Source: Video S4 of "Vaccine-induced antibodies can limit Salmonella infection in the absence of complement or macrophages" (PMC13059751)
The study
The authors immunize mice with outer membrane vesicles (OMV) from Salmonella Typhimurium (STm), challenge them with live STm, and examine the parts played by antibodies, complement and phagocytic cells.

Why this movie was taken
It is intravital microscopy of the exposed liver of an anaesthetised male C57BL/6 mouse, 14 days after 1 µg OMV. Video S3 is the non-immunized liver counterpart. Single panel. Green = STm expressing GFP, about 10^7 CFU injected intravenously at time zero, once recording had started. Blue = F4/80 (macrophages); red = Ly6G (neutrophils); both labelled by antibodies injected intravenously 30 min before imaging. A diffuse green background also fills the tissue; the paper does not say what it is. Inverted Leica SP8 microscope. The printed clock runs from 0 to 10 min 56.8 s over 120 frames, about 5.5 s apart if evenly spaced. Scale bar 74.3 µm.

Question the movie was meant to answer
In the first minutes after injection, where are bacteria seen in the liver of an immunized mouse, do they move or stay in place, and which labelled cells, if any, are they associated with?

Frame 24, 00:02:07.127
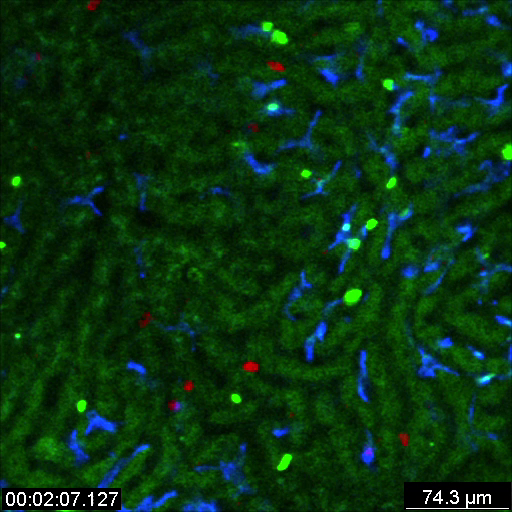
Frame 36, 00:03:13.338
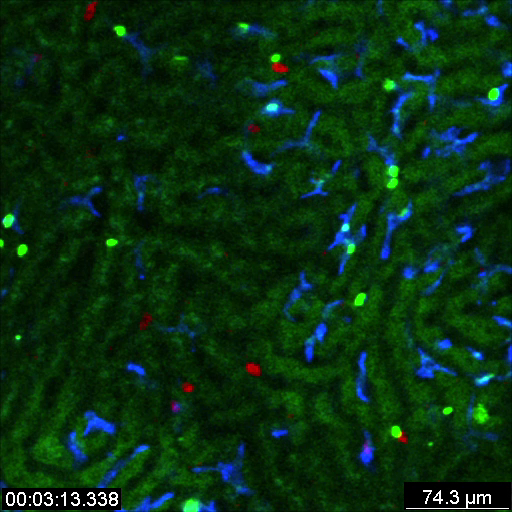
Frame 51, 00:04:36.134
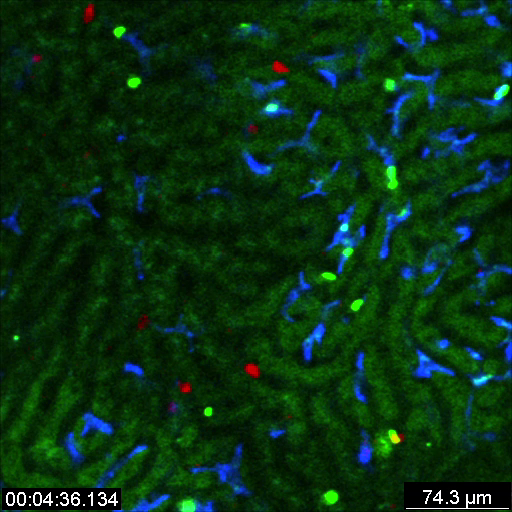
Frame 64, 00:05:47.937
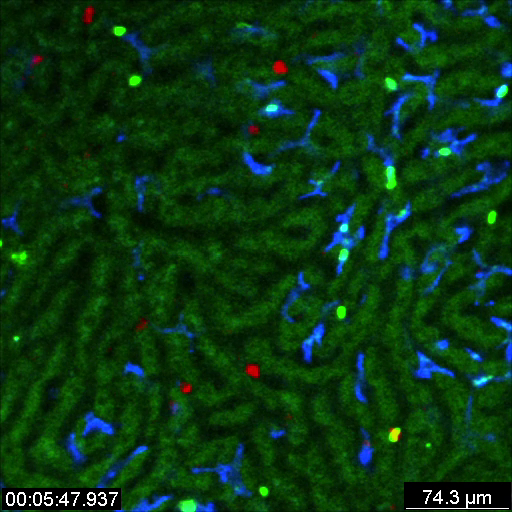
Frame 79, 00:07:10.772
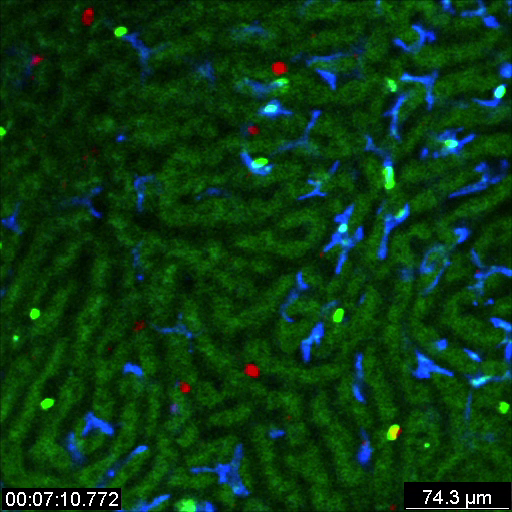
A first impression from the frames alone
The earliest macrophage-associated body shrinks and becomes beaded while younger bodies stay compact. The body held since about 1:01 is compact through 5:47, then appears smaller and broken into small pieces from about 8:22 to the end. Other bodies held at macrophages in the same plane keep compact, bright profiles, so general bleaching is a poor explanation. Inference: the aggregate could be breaking up, bacteria could be losing GFP through acidification or damage, or bacteria could be detaching piece by piece. The first-captured body changing could mean a processing delay of several minutes, but this is one clear case.

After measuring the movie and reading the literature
One held bacterial clump stretches and turns beaded
One green bacterial clump held beside a liver macrophage stretches, dims at its core and breaks into bright spots over its last four minutes, but none of five other bodies held almost as long does so, so this single case does not show a fixed delay before macrophages break bacteria down.

This is one body, and its cause cannot be tested here: there is no z-stack, no second label and no pH or viability reporter, and the green is clipped.

In the liver of an immunized mouse, a green body stops beside F4/80-positive macrophages at about 1 min and stays to the end. At roughly 8-9 µm across on screen it is probably a clump, although clipping inflates its size.

What is seen: the bright core is steady to about frame 70, then halves, and two or three spots appear, though only 42% of the last 12 frames pass the valley test. "Shrinks" is not right: the body lengthens from about 13 to 19 pixels with nearly unchanged area. Total green depends on the mask: unchanged within 13 px, down 21-32% inside brightness masks. With early pixels clipped, neither conservation nor loss of GFP can be proved.

The reader suggested a processing delay of several minutes. If contact age were the driver, other bodies should change at similar ages. Of five others held for about 80 frames or more (three at macrophages, one on a neutrophil, one at the frame edge), none loses its core, whereas this clump was at about 0.5-0.7 by 6-8 min. Conversely, two shorter-held bodies dim sooner: #20 goes from compact to a dim textured patch between two consecutive frames on a hazy macrophage, and #40 is diffuse and fades with almost no F4/80 signal. In the non-immunized liver one held object spreads to a faint ring away from macrophages. In these cases dimming does not need macrophage contact or immunization; some look like objects leaving the focal plane. The beaded stretching itself was not found in the three other movies measured.

The plane changes through the movie. Against a focus explanation, most of that change precedes the core loss, the late spots are sharp, and local structure is as stable as at unchanged peers. The best reading is a clump turning or being drawn into a chain, partly out of plane (inferred, about 50%); GFP quenching after uptake (about 25%) and pure plane change (about 20%) remain open.

The source paper reports capture, speed and association; this field is in Fig 2B, but the passages read and Fig 2 neither describe nor plot the change. Phagosome acidification in liver macrophages within 30 min and GFP quenching in neutrophils are already in print. What is left as new is one clump's change of shape.

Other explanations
1. GFP quenching, acidification or bacterial damage after uptake: about 25%. For: a steady fall after about 6-7 min, falling masked green, faint blue over the body. Against: 0 of 5 long-held peers fall; it gains little blue (40 to 56) while #19 (37 to 116) and #33 (88 to 207) gain a lot and stay bright. Untested: no reporter.

2. Pure plane or focus change: about 20%. For: puncta present from frames 1-2, before bacteria arrive, change between 0.23x and 7.6x (those in macrophages may have gained bacteria); #40 and the S3 ring look like out-of-focus bodies. Against: sharp late beads, late timing, stable local structure. Untested: no z-stack.

3. Piecewise detachment: about 5%. For: a faint third spot at the upper left late on. Against: no piece was seen leaving in the frames viewed; not tracked frame by frame.

4. General bleaching: rejected. Long-held peers stay at or above start, and the background rises from 40-44 to 57-58.

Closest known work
Nearest: PMC7673391 (opened): intravital liver imaging with pHrodo S. aureus particles at 0, 5 and 30 min, citing acidification within 30 min of administration. Same: capture in F4/80 liver macrophages followed by phagosome maturation. Different: pH reporter and particles, not GFP Salmonella in immunized mice; clump shape not described in the passages read. What is left as new is only the shape change of one clump.

PMC9900177 (opened): GFP S. aureus quenched by phagosomal ROS in neutrophils, with a stable second dye. Same: GFP loss can mark killing. Different: neutrophils, followed over up to 2 h, and it uses the second label missing here.

PMC13722319 (opened): review of Kupffer cell capture then phagolysosomal killing; cites the source paper. No shape time course in the passages read.

PMC13059751, the source (opened): capture only.

PMC10232770 (abstract only): IgA agglutination of S. Typhimurium; clumps, but no macrophages mentioned.

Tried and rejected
General bleaching (peers and background do not fall). Lateral drift (about 7 px in x and 3 px in y, slow; registered). Breathing jitter as the cause (no correlation). Loss tracking contact age (fails: 0 of 5 long-held peers). The claim that no other body dims (fails: #20 and #40). Peak counting on the clipped signal gave many false peaks on the saturated plateau and was replaced by valley depth, which detects the visible two-lobed body #19 early (92% of frames). Valley depth also fires for #11 late (75%) and #47 early (83%), where neighbouring objects lie within the window, so a valley alone is not specific to break-up. The last table of pre-labelled puncta failed with a script error; start/end ratios in a check are used instead. In S3, 5 of 15 tracks end below 0.4 of their start, but S3 drifts about 10-25 px and some links switch object or sit on pre-existing green (for example tracks 3 and 7), so only track 0 is relied on.

